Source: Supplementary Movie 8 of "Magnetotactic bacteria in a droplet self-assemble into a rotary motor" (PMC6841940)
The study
The authors enclose motile Magnetospirillum gryphiswaldense MSR-1, bacteria that carry an internal chain of magnetic particles, in water-in-hexadecane-oil droplets. They apply a constant, uniform horizontal magnetic field and study how the bacteria and the fluid move. In these cultures roughly half of the bacteria are north-seekers and half are south-seekers. The cell body is about 3-4 µm long and 1 µm wide.

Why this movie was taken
It looks at individual bacteria near the droplet interface in a dilute suspension, where single cells can be followed. Single panel, phase contrast, no fluorescent marker; bacteria appear mainly as dark elongated bodies. The view shows part of one droplet, with its curved edge at the right and oil outside. The red arrow marked B gives the field direction (up). The printed clock runs from 0 to 1.2 s over 31 frames, about 0.04 s apart. Field strength, droplet radius and the length of the white scale bar are not stated for this movie.

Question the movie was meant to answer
How do individual bacteria move and orient their bodies near the droplet interface while a magnetic field is applied?

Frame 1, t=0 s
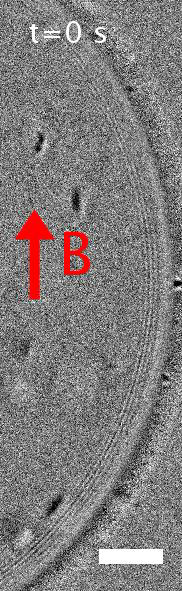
Each Magnetospirillum cell is both a swimmer and a compass needle. Its chain of membrane-bound magnetite crystals, known to be anchored along the cell axis, gives the body a permanent magnetic moment, so the field twists the cell into line without appreciably pulling it along. Propulsion comes from rotating flagella, carried at both poles in this species (PMC9365388); north-seekers swim along B and south-seekers against it. In a droplet, both types should therefore be guided toward the wall on opposite sides. There, contact and hydrodynamic forces can turn a cell along the oil interface while magnetic torque turns it back toward B. The movie tests how individual cells settle that contest.

At the start, two cells in the droplet interior lie close to the field axis, one nearly parallel and one tilted by about 20°, as expected where magnetic torque dominates. A third, near the lower wall, is tilted roughly 40° from B and lies nearly parallel to the adjacent interface, which suggests that the wall is influencing it. It sits about two body lengths inside the dark rim, but the droplet also curves in depth, so contact cannot be judged. Fainter blurs are probably out-of-focus cells. One frame cannot reveal swimming direction or polarity.

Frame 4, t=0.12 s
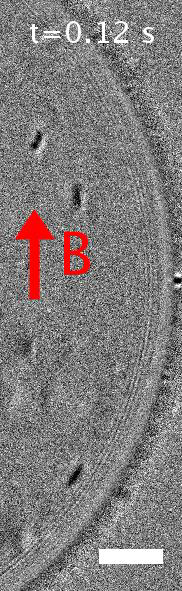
The cell near the lower wall is actively swimming, with its velocity component pointing along B, as expected for a north-seeker. Between 0 and 0.12 s it advances between one and a half and two body lengths at a nearly constant pace; taking the stated 3-4 µm cell length, that is roughly 40-60 µm/s. It travels almost along its own long axis, as flagellar thrust on a rod predicts, and the path follows the adjacent interface: body, path and local wall tangent agree to within a few degrees throughout.

Its tilt from B falls slightly, from about 37° to 34°. Magnetic torque would produce this turn, but so would following a wall that is itself curving toward the field axis, so this interval cannot separate the two.

The two interior cells shift by only a fraction of a body length and stay roughly field-aligned, so alignment does not require net swimming. They may be weakly motile or pausing. Their near-stillness argues against strong flow there carrying cells along, though flow near the wall could differ.

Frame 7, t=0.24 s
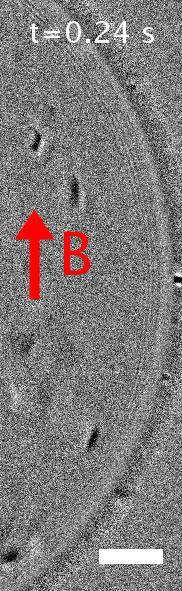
The swimming north-seeker briefly turns its body toward B, away from the wall direction. Its tilt falls from about 34° to 18° by 0.2 s, when the local wall tangent is still near 30° and the path near 25°, and then rebounds slightly to 21-22° at 0.24 s. The body therefore leans nearer to B than either the wall or its own track, which magnetic torque would produce, although a wall that pushes swimmers off and a wobble about the swimming axis would act the same way here. Its pace is unchanged, with nearly two body lengths covered, and it stays roughly two body lengths inside the rim.

A second cell comes into view along the lower wall, moving mostly across B toward the wall. It lies about 65-70° from B, further off the axis than the nearby interface. If it is magnetic, something is holding it far off the field axis, most likely the wall; a weakly magnetic cell is the alternative.

The straighter interior cell, the one closer to the wall, creeps about a quarter body length along B while its curved neighbour barely moves, which suggests weak propulsion or slow local flow rather than strong circulation there.

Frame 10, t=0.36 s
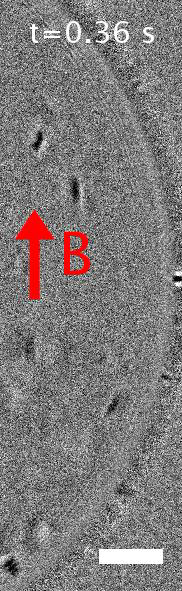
The north-seeker now turns away from B, back to the wall direction and then past it. Its tilt rises from about 22° to 24-26° by 0.28-0.32 s, matching the local wall tangent, and reaches about 33° at 0.36 s, when the wall lies only about 20° from B. It keeps advancing, by one and a half to two body lengths, and edges slightly closer to the rim. The first part of the turn fits realignment with the wall after the swing toward B, but the overshoot toward the wall is predicted by neither magnetic alignment nor simple wall-following. A likely cause is wobble of a helical body as its flagella rotate; local fluid shear or hydrodynamic attraction to the wall is also possible. Its contrast weakens, suggesting that it is also changing depth.

The cell at the lower wall makes little headway: it shortens in projection, then shifts about half a body length back against B, so it is probably pivoting, tilting in depth or reversing. This leaves its polarity open.

The two interior cells stay almost still and near the field axis, again arguing against strong flow there.

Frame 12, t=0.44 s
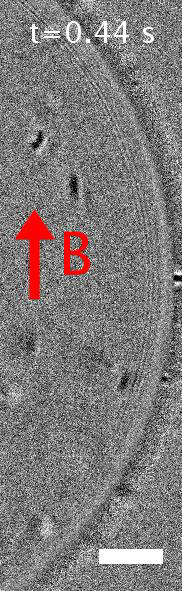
The north-seeker swings further outward and then back toward B, so its outward turn was transient. Its tilt climbs to about 45° at 0.4 s, then drops to roughly 20° within about 0.04 s, while it keeps its pace and advances a little over one body length. Its path turns far less than its body, lying 20-30° from B and within about 5-10° of the wall direction. A body swinging about a steadier track favours helical wobble over sustained attraction to the wall, although magnetic restoring torque may add to the return. It remains just under two body lengths inside the rim. Its weaker image makes the exact angle less certain.

The cell at the lower wall retreats against B, back along the wall, at a pace typical of swimming, and has left the field of view by 0.44 s. That makes a swimming reversal, known in this species at about one every two seconds (PMC9365388), more likely than the pivot I suggested, though carriage by local flow remains possible.

The more central interior cell, curved in outline, tilts several degrees further from B without travelling, so modest orientation swings also occur away from the wall. Its neighbour stays aligned and creeps slightly along B.

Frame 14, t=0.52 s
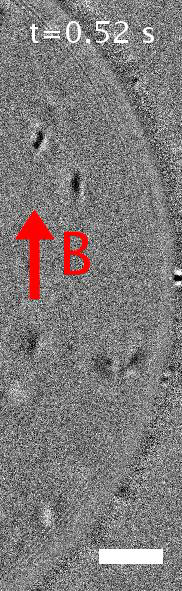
The north-seeker swings its body outward again, so its return toward B was itself brief. Its tilt climbs from roughly 20-25° to about 40° within one frame and stays near 40-45° at 0.52 s, while it advances a little over one body length at its usual pace. Its path lies only 25-30° from B, so thrust and heading are not perfectly axial. A repeated swing about a steadier track strengthens the case for wobble, probably from flagellar rotation of a helical body, over gradual magnetic alignment. Frames 0.04 s apart could undersample such a motion, so no period can be read from it.

The local wall is now only about 10° from B, so the cell heads obliquely toward it, yet it remains separated from the rim in projection. Its image is fading further, probably as it leaves the focal plane, which makes these angles approximate.

Of the two interior cells, the curved one eases slightly back toward B and its neighbour creeps along B; neither travels far.

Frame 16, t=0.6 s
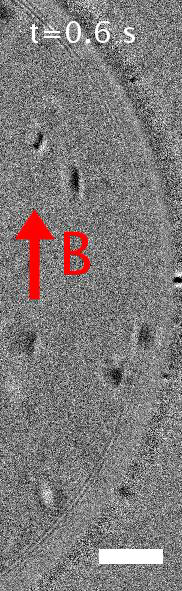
The north-seeker turns its path, not just its body, toward B. Over 0.08 s it advances a little over one body length at its usual pace; its heading falls from nearly 30° to roughly 10° from B, and its blurred body rotates from about 45° through 30° to within about 10° of B. Because heading and body turn together, this looks like more than the earlier wobble. The nearby wall is also almost parallel to B here, so magnetic torque and wall guidance now favour the same direction. The cell still shows a gap of about one body length from the rim, its closest approach so far.

A second, previously blurred cell sharpens as it swims the opposite way, against B and obliquely toward the wall, covering over half a body length. It is probably a south-seeker. These opposed tracks make a shared current unlikely to be carrying both.

Near the lower wall, another out-of-focus cell, probably a north-seeker, travels almost straight along B by nearly one body length. The two interior cells barely move and stay near the field axis.

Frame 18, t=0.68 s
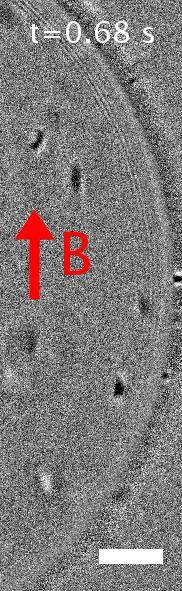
The north-seeker now runs almost exactly along B, extending its turn at 0.6 s. It advances slightly over one body length at its usual pace, with almost no net displacement toward the wall. The adjacent wall is itself nearly parallel to B here, so the track still cannot separate magnetic alignment from wall guidance. A gap of about one body length remains, so sustained contact is not needed to keep it on this path. Its faint body seems to lean slightly away from the wall, suggesting that wobble continues about the straighter track.

The probable south-seeker also comes into line, rotating from an oblique posture to within about 10-15° of B while advancing roughly half a body length against it. It is sharper but still short in projection, so it may be tilted in depth, hiding some of its speed. Opposite travel along one axis fits magnetic guidance of both polarities.

The blurred cell near the lower wall continues along B but slows. The curved interior cell tilts about 10° further from B without travelling.

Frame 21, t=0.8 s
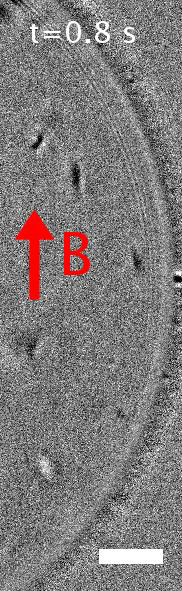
The north-seeker passes the point where wall and field run parallel and curves inward sooner than the droplet wall does. Over 0.12 s it advances about two body lengths along B at its usual pace, on a path turning to about 10° to the wall-averse side of B, while the wall itself tilts inward by only a few degrees. Its gap from the rim therefore widens by a third to half of a body length. Its body leans the same way, by roughly 15-20° through three successive frames, which looks less like brief wobble. Magnetic torque alone would hold it along B and bring it toward the wall, so something else turns it inward; a wall that steers swimmers away, probably hydrodynamically because a gap remains, fits, but simple wall-following does not explain the excess. Local flow could also contribute.

The probable south-seeker swims about one body length almost straight against B, nearing the wall that curves across its path. By 0.76 s its body swings to roughly 60° from B while its track stays straight, then it nearly vanishes, probably by leaving focus. Its alignment at 0.68 s was therefore transient.

The blurred cell near the lower wall creeps over half a body length along B. The two interior cells barely travel, though the curved one swings.

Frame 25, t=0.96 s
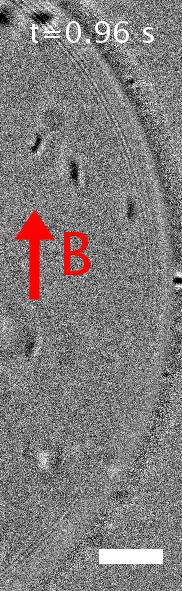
The north-seeker keeps following the inward-curving wall while swimming along B. It covers two to two and a half body lengths at an even pace. Its path lies 5-10° inward of B, close to the local wall tangent, and its gap from the rim hardly changes, which supports hydrodynamic wall guidance, though flow remains possible. Its body takes up two directions in turn: the inward lean falls to about 10° and matches the wall tangent at 0.92 s, then one frame later the body lies almost parallel to B while the wall has moved to about 12°. Magnetic torque would produce that step back toward the field, but one frame could also be wobble.

Near the upper wall, another cell enters and moves a little over one body length roughly along the interface with a component against B. Its body lies about 60° from B at first, then pivots to lie almost across B by 0.96 s. It is probably a south-seeker held off axis by the wall, but a carried north-seeker cannot be excluded.

The curved interior cell rotates toward B without travelling, while its neighbour creeps along B. Low along the wall an out-of-focus cell appears on the earlier south-seeker's course, possibly the same one.

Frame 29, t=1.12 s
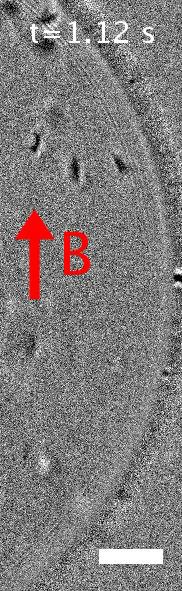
The north-seeker keeps tracing the inward-curving wall, covering about two body lengths along B, then turns its body inward past the wall direction and slows abruptly. Its path lies about 7° from B until 1.04 s and then turns inward to match the local wall tangent, near 18°, by 1.08 s. Its body tilts from near B to about 30° and then 33° by 1.12 s, pointing away from the rim by some 10-15° more than the wall, and its last step is only about a third of the usual length. Its gap has narrowed slightly rather than opened. The swing carries the body from the field direction toward the wall's, but neither magnetic torque nor simple wall-following predicts the overshoot. Wobble, flow, or a turn in depth, which would also hide speed, are possible.

Low along the wall, an out-of-focus cell travels against B, roughly parallel to the interface at about 45°, covering about two body lengths. It is probably a south-seeker, perhaps the one lost earlier, and its opposite travel argues against one wall current carrying both cells. The blurred cell that had been creeping along B stops by 1.04 s and then slips back.

The upper-wall cell stops by 1 s and lies across the wall rather than along it, so my south-seeker reading is weakened; a north-seeker pressed outward fits as well. The interior cells stay put.

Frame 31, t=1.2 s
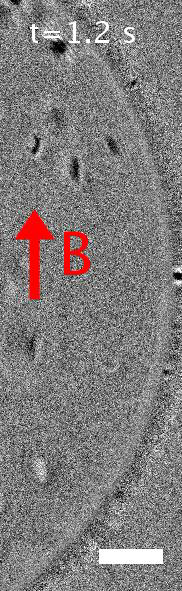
The north-seeker recovers from its brief slowdown and keeps following the wall without touching it in projection. Its first step after 1.12 s is short, but by 1.2 s its pace is nearly back to normal, with about one body length covered in all. Its path runs roughly 20-25° inward of B, close to the local wall tangent, and its gap hardly changes, so the sharp turn at 1.12 s was no lasting departure. Its body drops back to about 25°, within a few degrees of both its track and the wall. Body, path and wall now agree, all well off B, so wall guidance explains this posture better than magnetic alignment alone.

The cell at the upper wall turns out of its crossing posture and fades, probably leaving focus, so lasting trapping there is not shown. Just inside it, a blurred dark body moves toward the wall by over half a body length, mostly across B; swimming, crowding or local flow could do this. Low in the droplet, the blurred cell that had stopped edges about a quarter body length further back against B. The interior pair stays nearly aligned and still. Wall-following is thus seen clearly in one cell, not established for all.

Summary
Each Magnetospirillum cell is driven by its flagella, while its magnetite chain lets the field turn it toward B. Near the oil, the interface can turn it too. From 0 to 1.2 s one probable north-seeker swam some 16-19 body lengths, roughly 45-60 µm/s if cells are 3-4 µm long. Until 0.6 s its path approached B as the wall itself curved that way; near 0.6-0.68 s it ran almost along B. It then bent inward, at first slightly ahead of the wall and from 0.84 s with it, reaching 20-25° from B by 1.2 s. Its body swung by tens of degrees about this smoother path, sometimes lying along the wall, sometimes nearer B, and sometimes overshooting, and it slowed briefly near 1.12 s. A probable south-seeker moved against B at 0.6-0.8 s. Of two interior cells, the curved one remained in place, about 15-33° from B, while its straighter neighbour stayed within about 10° of B and crept slightly over one body length along it. Guidance by wall, field and perhaps flow fits these tracks, but the movie does not measure their separate forces.

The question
The movie answers this partly. One cell clearly travels along the interface with a component along B, while its body wobbles. It matches the wall tangent at 0-0.12, 0.28-0.32, 0.92 and 1.16-1.2 s, turns nearer to B than the wall at 0.2 s, and lies almost along B at 0.96 s, as successive alignment with wall and field would predict. It also overshoots both, pointing up to 45° wallward of B at 0.4-0.52 s and 15-30° inward at 0.72-0.8 and 1.08-1.12 s. The frames from 0.8 to 1.2 s are the most informative, because wall and field directions diverge there and the path follows the wall. A second cell moves oppositely (0.6-0.8 s), suggesting that both polarities are present. Other near-wall cells stall, retreat or blur. Polarity is inferred, one long track cannot show what is typical, and without a field-off comparison the magnetic contribution is unproven.

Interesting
First, the long-tracked cell keeps a gap of one to two body lengths from the visible rim. This could mean guidance without contact: in flat circular traps without a field, this species also swims most often 2-5 µm from the side wall (PMC9365388). But the droplet curves in depth, so the cell may touch the wall at another height. The gap is clear in projection; its meaning is uncertain. Three-dimensional tracking with the field on and off would test it.

Second, that cell's body swings faster than its path turns, especially at 0.36-0.52 s. Flagella-driven wobble of a helical cell is plausible, with moderate confidence, and magnetic and wall torques pulling in turn may contribute; blur and 0.04 s sampling limit the reading. Faster imaging with labelled flagella, plus tracer beads to measure shear, could separate the causes.

Third, the interior pair remains near the field axis with little travel, the straighter one creeping at about a tenth of the swimmer's speed or less. They may be weakly motile or non-motile magnetic cells; I am fairly sure of the slow travel but not its cause. Rotating the field would test magnetic response, and tracer beads would separate propulsion from flow.

